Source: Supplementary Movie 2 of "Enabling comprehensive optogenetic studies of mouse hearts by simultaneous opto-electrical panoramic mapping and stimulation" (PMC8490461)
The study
The authors build a cup of 294 optical fibers and 64 electrodes that surrounds the ventricles of an isolated, perfused mouse heart, to record and stimulate optically and electrically.

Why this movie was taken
It is an ultra-slow-motion excerpt of Movie 1, showing one activation of a wild-type C57BL/6J heart in sinus rhythm (about 5 Hz). The heart is stained with the voltage-sensitive dye di-8-ANEPPS; blebbistatin suppresses motion. These are animations computed from the recordings, not camera images. Top: one optical (red, o112) and one electrical (black, e31) trace, with red boxes on atrial signals, a moving red time bar and a clock (111.8 to 138.5 ms). Lower left: the activation wavefront, optical above electrical, on the ventricular surface from six angles (A/E, azimuth/elevation); small models show left ventricle red, right ventricle blue. Lower right: stereo and Mercator projections, scale bar 3 mm. Red and blue dots mark sites o112 and e31. The wavefront color scale is not given.

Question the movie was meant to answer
Where and when does each part of the ventricular surface activate, and how do the optical and electrical maps compare?

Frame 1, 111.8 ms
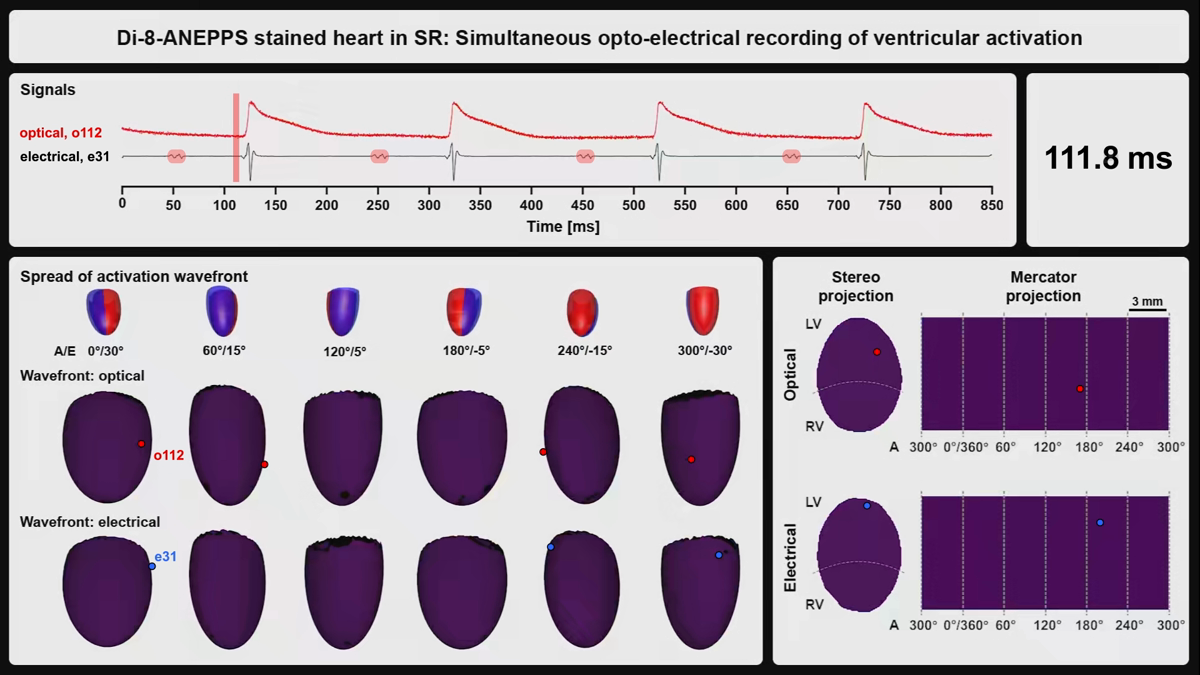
The ventricles are at rest between beats, waiting for an impulse that has already left the atria. Normally the sinus node fires, the atria depolarise, and the AV node delays the impulse before the His-Purkinje network delivers it rapidly to the inner ventricular walls. Sodium channels and gap junctions then carry depolarisation from myocyte to myocyte, outward to the surface. Di-8-ANEPPS in the myocyte membranes reports transmembrane voltage, while the electrodes sense extracellular potential, which deflects sharply as the wave passes. The experiment asks where this wave first reaches the epicardium of each ventricle, how it spreads, and whether the two signals agree. Blebbistatin blocks myosin, so the voltage signal is largely free of contraction.

At 111.8 ms, neither map shows a wavefront on either ventricle, and both traces sit at baseline, with the LV myocytes at o112 repolarised after the previous beat. The atrial deflection came at about 53 ms and the ventricular one follows at about 125 ms, so conduction is intact and the impulse is probably now in the AV node or His-Purkinje system, which surface sensors cannot resolve. The traces repeat roughly every 200 ms, each ventricular beat preceded by an atrial signal, as expected for sinus rhythm.

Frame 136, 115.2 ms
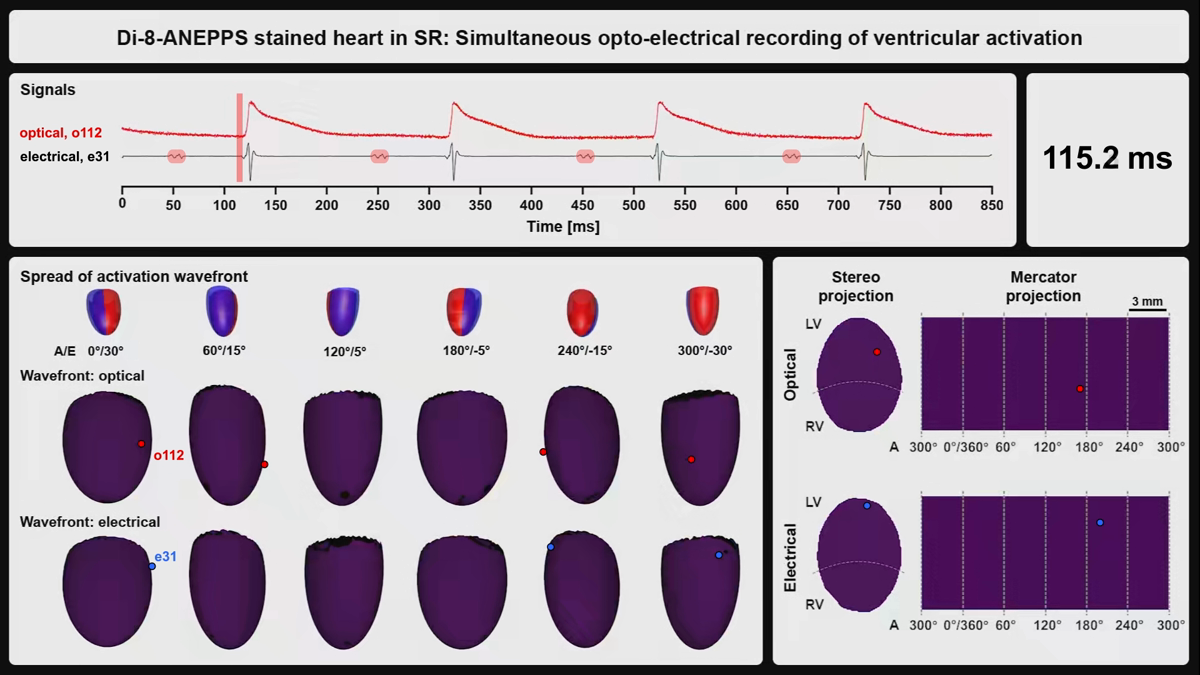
The ventricular surface stays at rest for another 3.4 ms. Neither map shows a wavefront on either ventricle, and the traces at o112 and e31 are still flat under the time bar.

About 62 ms have passed since the atrial deflection, so this silence is the tail of the AV delay. Slow, calcium-dependent conduction through the nodal cells normally accounts for most of it, giving the ventricles time to fill in a working heart. In mice the interval from His bundle to ventricle is typically around 10 ms, and the local deflections here come at about 125 ms. The impulse has therefore probably left the node and is running down the His bundle and its branches, and may be starting to excite the septum or endocardium, out of reach of these sensors.

The quiet base also argues against an accessory pathway: the atrial impulse has not leaked across the insulating fibrous ring to excite ventricular muscle early.

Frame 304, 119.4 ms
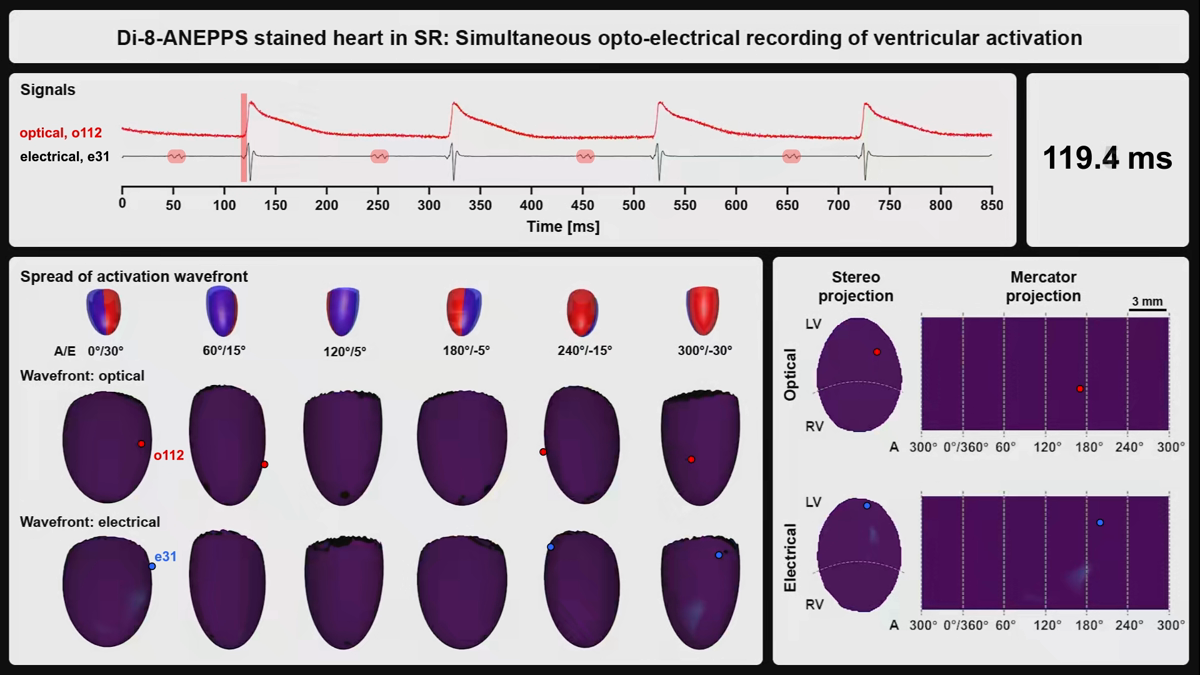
The impulse is now close to the outer surface of the left ventricle, about 66 ms after the atrial deflection, but no surface muscle has yet activated on either map. Each site on these maps brightens for about 3 ms, peaks, and fades for another 3 ms, along nearly the same curve everywhere and in both recordings. Brightness therefore marks how near a site is to its local activation time, not how fast or how far its cells depolarise. The faint electrical patch that has appeared by 119.4 ms, on the apical half of the LV wall slightly apical to o112, marks muscle still more than 2 ms from activating, while the base around e31 stays quiet.

The place fits delivery by the Purkinje network. In mice, contacts between Purkinje fibers and myocytes are densest about a third of the way up from the apex, and most LVs break through near the apex, though 3 of 10 did so higher on the wall (PMC7957598). The wave is probably still crossing the wall.

The optical map shows nothing yet, so the dye times this muscle later. Electrodes may mark an approaching wave, whereas light averages over depth. With 64 electrodes, the site is only roughly located.

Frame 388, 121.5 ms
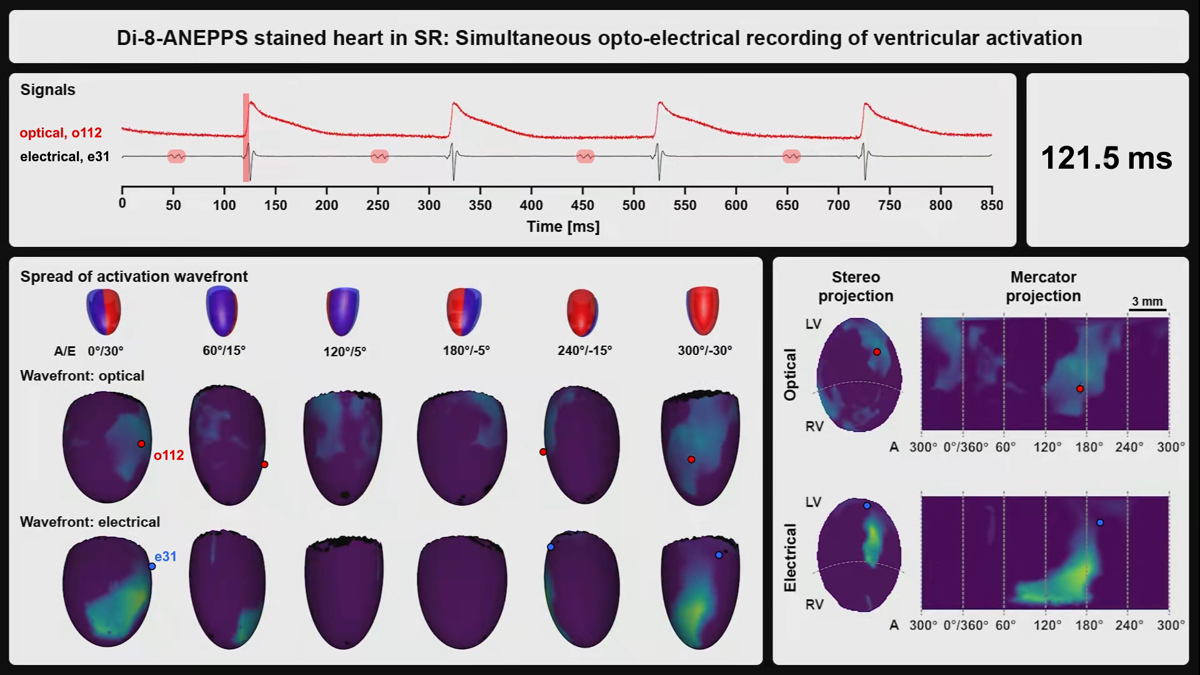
Electrically, the first surface muscle is now about to activate, while optically both ventricles are still 1 to 2 ms away. The electrical signal nears its peak on the apical LV wall and continues around the apical end onto the adjoining RV flank, leaving most of the RV wall quiet. Because this broad band is so evenly timed, the impulse is probably reaching the surface over several millimetres almost at once from the Purkinje-fed inner wall.

The dye signal first appeared just basal to o112 at about 120.4 ms, and by 121.5 ms it takes in o112 and runs from near the LV base well down the wall. Separate RV patches, mainly near the base, appear from about 120.6 to 121.0 ms, with quiet muscle between them and the LV. These separate, nearly synchronous approaches suggest delivery through both bundle branches. The LV patch lengthens by several millimetres in under 1 ms, whereas paced mouse epicardium conducts at about 0.3 mm/ms (PMC3106008), so this is a broad front surfacing, not sideways spread.

Both methods thus place early activation on the LV wall, but the electrodes favour its apical part and the dye the muscle around o112. Sparse electrodes and differing depth sensitivity could explain the mismatch.

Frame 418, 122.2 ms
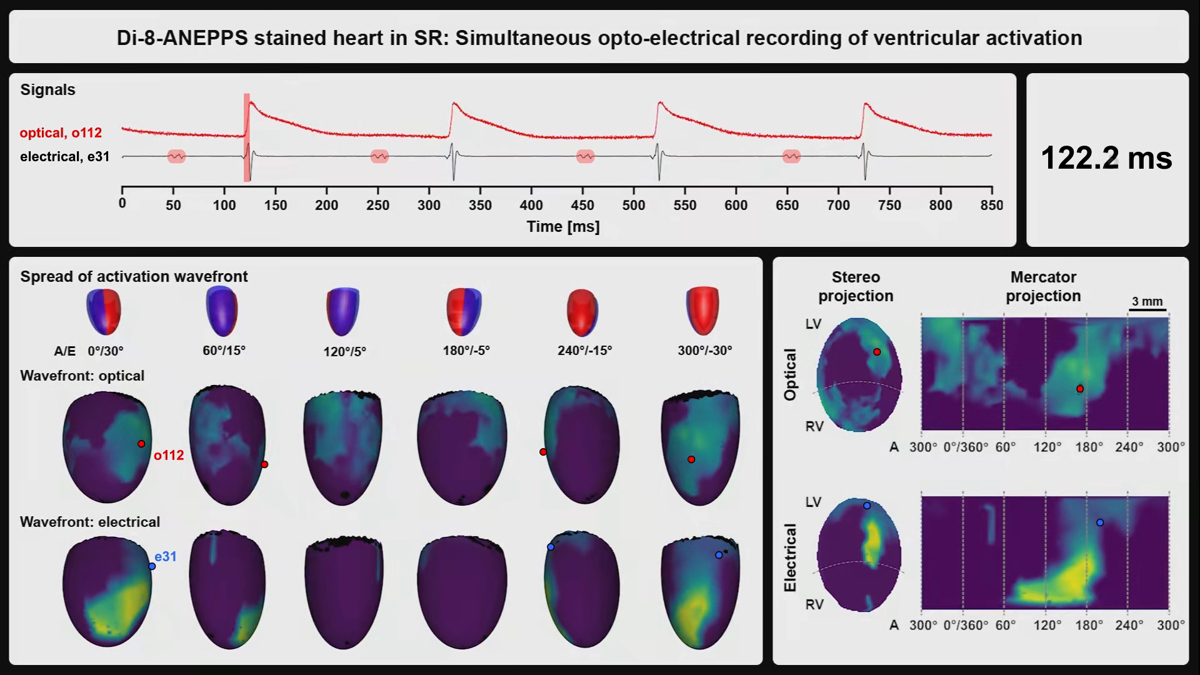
The apical LV wall is now activating by the electrodes' timing, together with a band that curves around the apical end onto the RV flank. This electrical signal is at or close to its peak over several millimetres within about half a millisecond, far faster than surface conduction, so the wave is probably arriving from the inner wall on a broad front.

Optically, no muscle has reached its activation time yet. The dye signal around o112 has risen to nearly three quarters of its peak, so these myocytes are within about 1 ms of activating, and the basal RV patches follow closely. A strip along the LV base now joins the LV patch to the basal RV patch at one interventricular border. Its faintness means that this muscle is still some 2 ms from activation. The strip spans about 3 mm and appears within 0.7 ms, which again favours near-simultaneous breakthrough or merging fronts over spread from one end. At the other border, mostly quiet muscle separates the ventricles.

Electrical activity reaches e31 faintly from about 121.9 ms, so both methods expect the LV base after the wall. They still disagree near the apex, which is optically quiet, and on the RV, where only a thin electrical streak has appeared near the base.

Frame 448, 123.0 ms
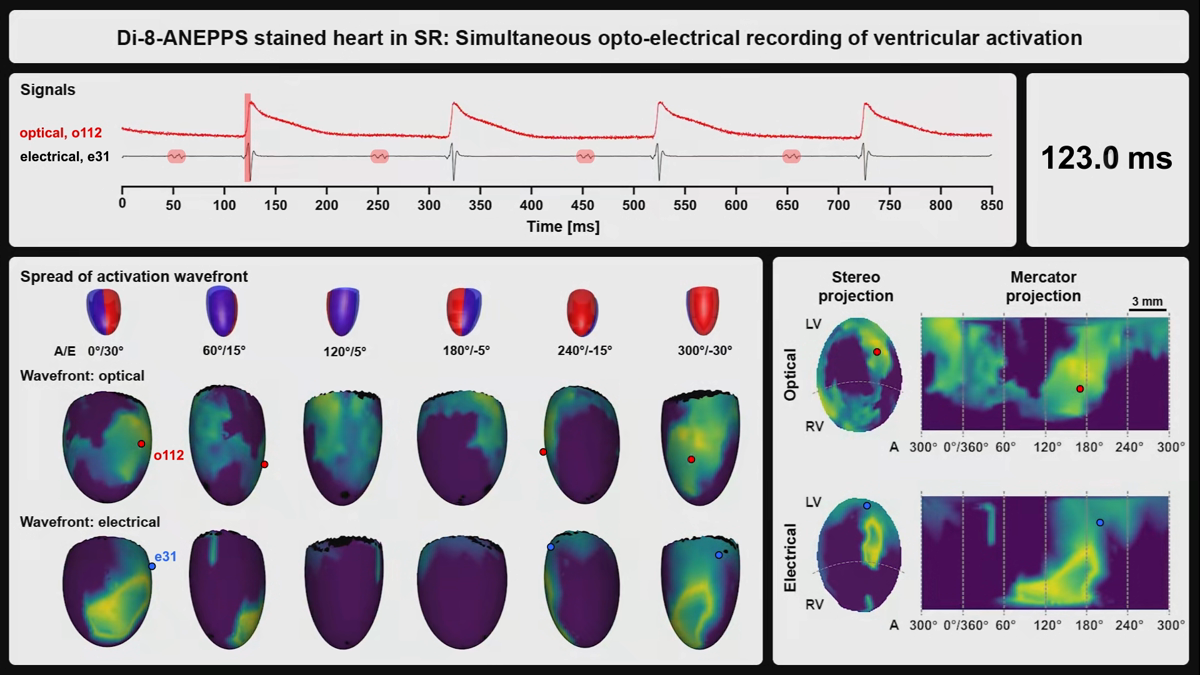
The electrical wave is now spreading away from its early LV site, just as the dye reports the first surface activation. Just apical to o112, the electrical signal has passed its peak since about 122.5 ms and a bright rim surrounds it. The rim is the line of muscle activating now, and it has moved outward and toward the base, leaving activated muscle behind.

Just basal to o112, the dye signal reaches its peak, and the o112 trace is about halfway up its upstroke. The basal RV muscle is only slightly behind. The two methods therefore put the first activation about 1 ms and a few millimetres apart: electrodes at about 121.8 ms in the more apical LV wall, dye at about 123.1 ms basal to o112. This is not a constant lead, because just basal to o112 the electrical signal is still rising as the optical one peaks. Depth could contribute, since an optical upstroke pools layers that fire in sequence, whereas an electrogram marks the passing wave.

A narrow optical bridge now joins the ventricles at the second border, but it is dim, so its muscle activates later. The apex and part of the LV wall remain quiet. Faint electrical activity at the RV base shows that muscle there is still about 2 ms from activation.

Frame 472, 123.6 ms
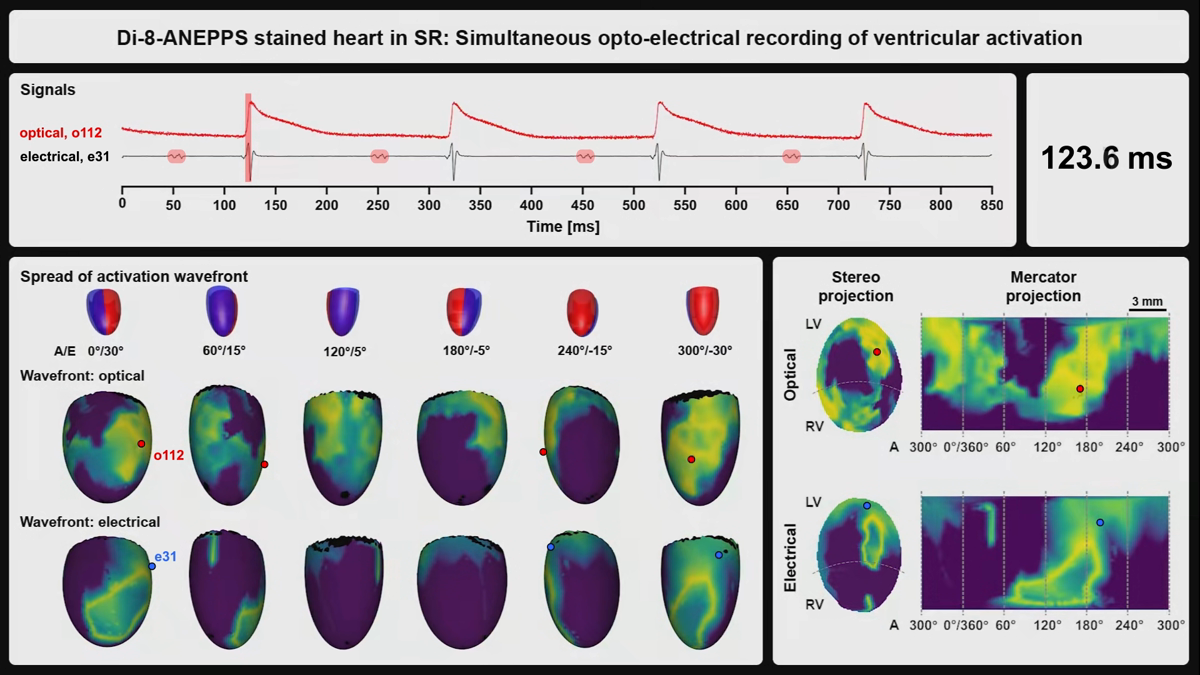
The LV wall around o112 and the RV base are now activating together by the dye's timing. The muscle just basal to o112 has just passed its activation time, o112 and the wall apical to it are at theirs, and so is the basal RV. About 6% of the surface has activated optically, and the rest of the lit area is still approaching. Sodium current normally drives this upstroke. Such even timing on separate parts of both ventricles fits nearly synchronous delivery through the two bundle branches.

The electrical front keeps moving toward the LV base. It has run from just apical to o112 at about 122.1 ms to the wall basal to it, some 2 mm in about 1.5 ms. At more than 1 mm/ms, this outruns the roughly 0.3 mm/ms of paced mouse epicardium (PMC3106008), so the surface is probably being reached from within in an apex-to-base order rather than by conduction along it. Its muscle of origin is fading because its activation is past.

The muscle along the LV base near e31 brightens and should be next. The apex and part of the LV free wall remain optically quiet, and most of the RV remains electrically quiet.

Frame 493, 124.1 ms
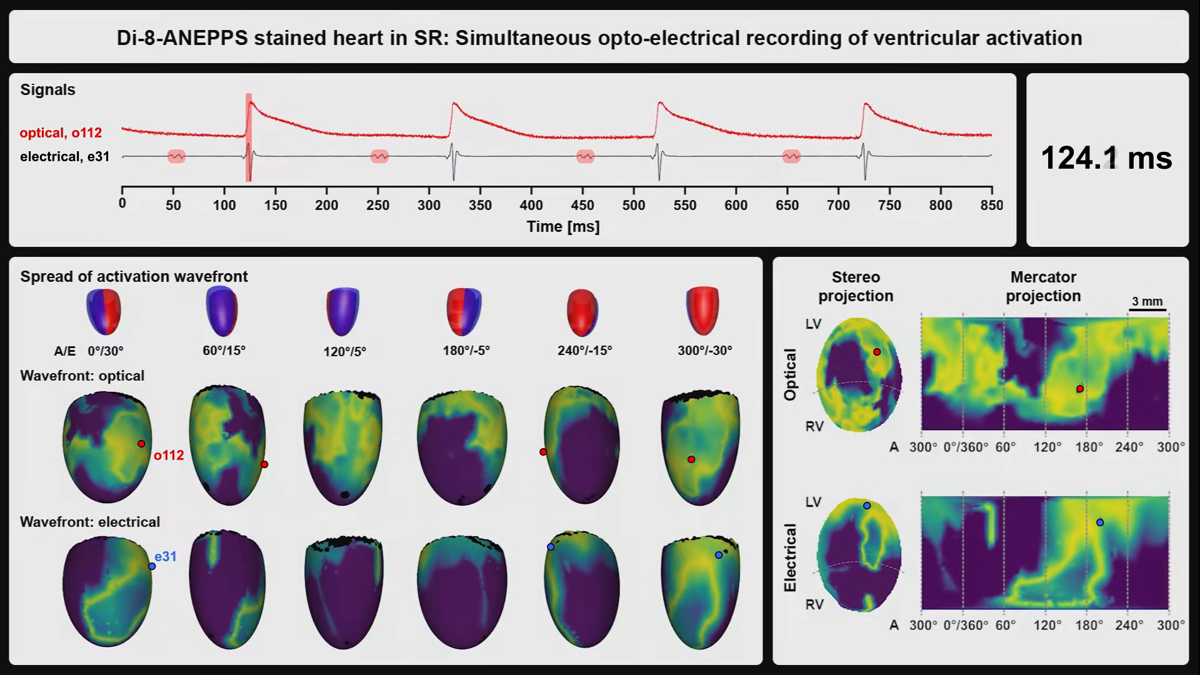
Activation is now spreading to the LV base and across the RV wall, while the earliest LV muscle has already fired. Over 0.5 ms the dye signal peaks along part of the basal LV and across much of the RV, and it begins to fade just basal to o112, where activation came about 0.8 ms ago. These myocytes are not repolarising, because the mouse action potential lasts tens of milliseconds. The map simply drops each site within about 3 ms of its activation. Roughly a fifth of the surface has now activated optically, on both ventricles.

The electrodes also peak around e31 and along the LV base, so both methods agree that the base follows the wall by about 0.5 to 1 ms. The rim continues to separate fired from waiting muscle.

The methods part on the RV. The dye times most of its wall at about 124 ms, but only the apical flank and a narrow basal streak have activated electrically. Sparse or poorly placed electrodes, or a differing depth of recording, could explain this. The optically quiet apex and part of the LV wall still await the wave.

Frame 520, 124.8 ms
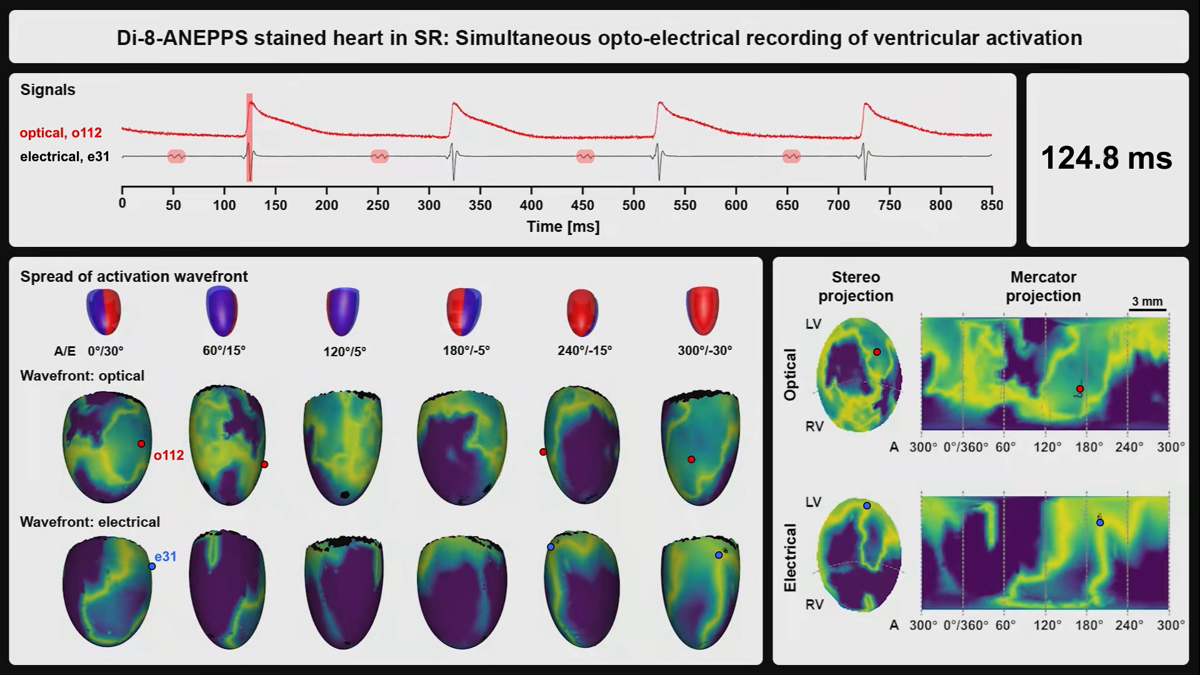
The wave has now activated nearly half of the surface by the dye's timing, and its edges mark where it stands. The early fading spreads through o112 and up toward the LV base, because this muscle fired about a millisecond ago or more, and the brightest band lies at the borders with quiet muscle. This band is the line activating now, between fired muscle around o112 and the late part of the LV wall.

On the RV, the line has moved from the upper wall to the lower wall, so activation runs toward the apex there. The patchy dimming behind it suggests that neighbouring RV areas fired at slightly different times, as expected if the wave surfaced at several places.

The electrodes show the same hollowing and bright rim on the LV, and the two methods agree on how much of this ventricle has fired: roughly 40 to 50%. They differ most on the RV, where about 40% has activated optically but only some 6% electrically. Electrical activity strengthens along more of the base, including toward the RV, while the optically quiet apex and part of the LV wall still wait.

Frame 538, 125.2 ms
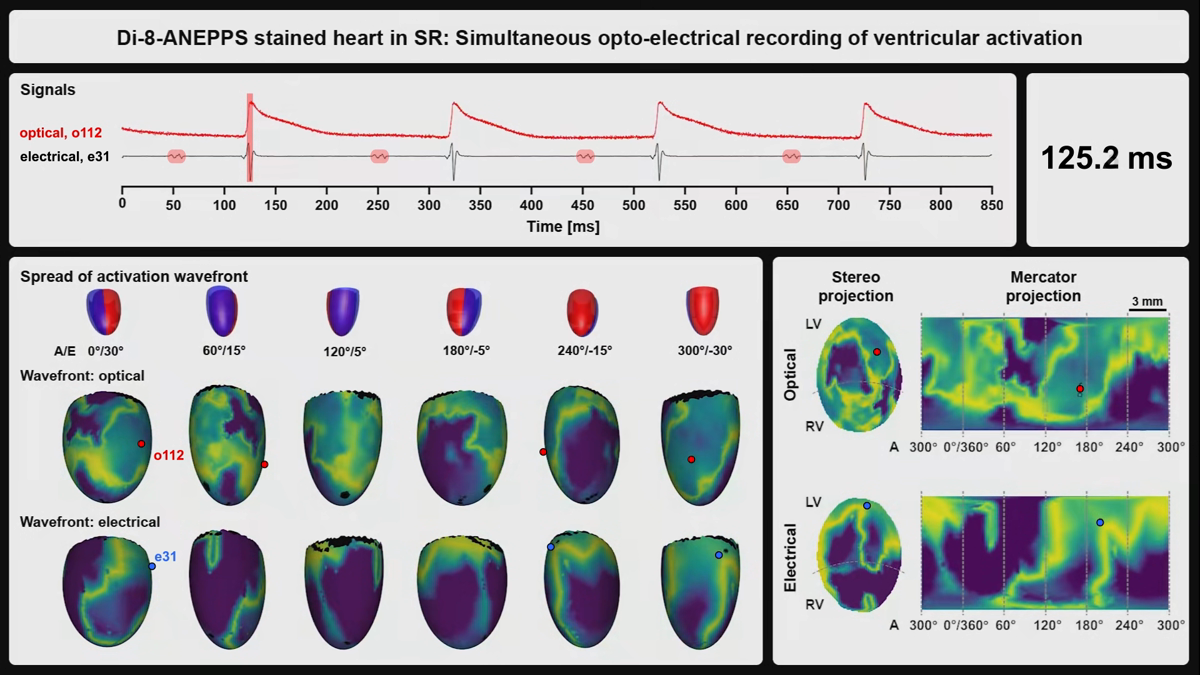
Activation is now moving around the base, while the LV wall and the nearer LV base have fired. Over 0.4 ms the dye signal fades along the basal LV close to e31 and stays near its peak farther around, toward the RV border, where the muscle activated at about 124.8 ms. On the RV, the activating line continues down the wall toward the apex. About half of the surface has now activated optically.

The electrodes give the same order at the base. Activity starts to fall around e31, fitting the steep deflection of its trace near 125 ms, and it peaks farther along the LV base and at the RV base, about 1 ms after the e31 region. Such a sequence could be a wave running around the base or breakthroughs in close succession.

The border of the late LV wall creeps forward by a few tenths of a millimetre, about what slow surface conduction would cover. Most of the RV wall is still electrically quiet, although the dye says that nearly half of the RV has fired, so the two methods now disagree by several milliseconds there.

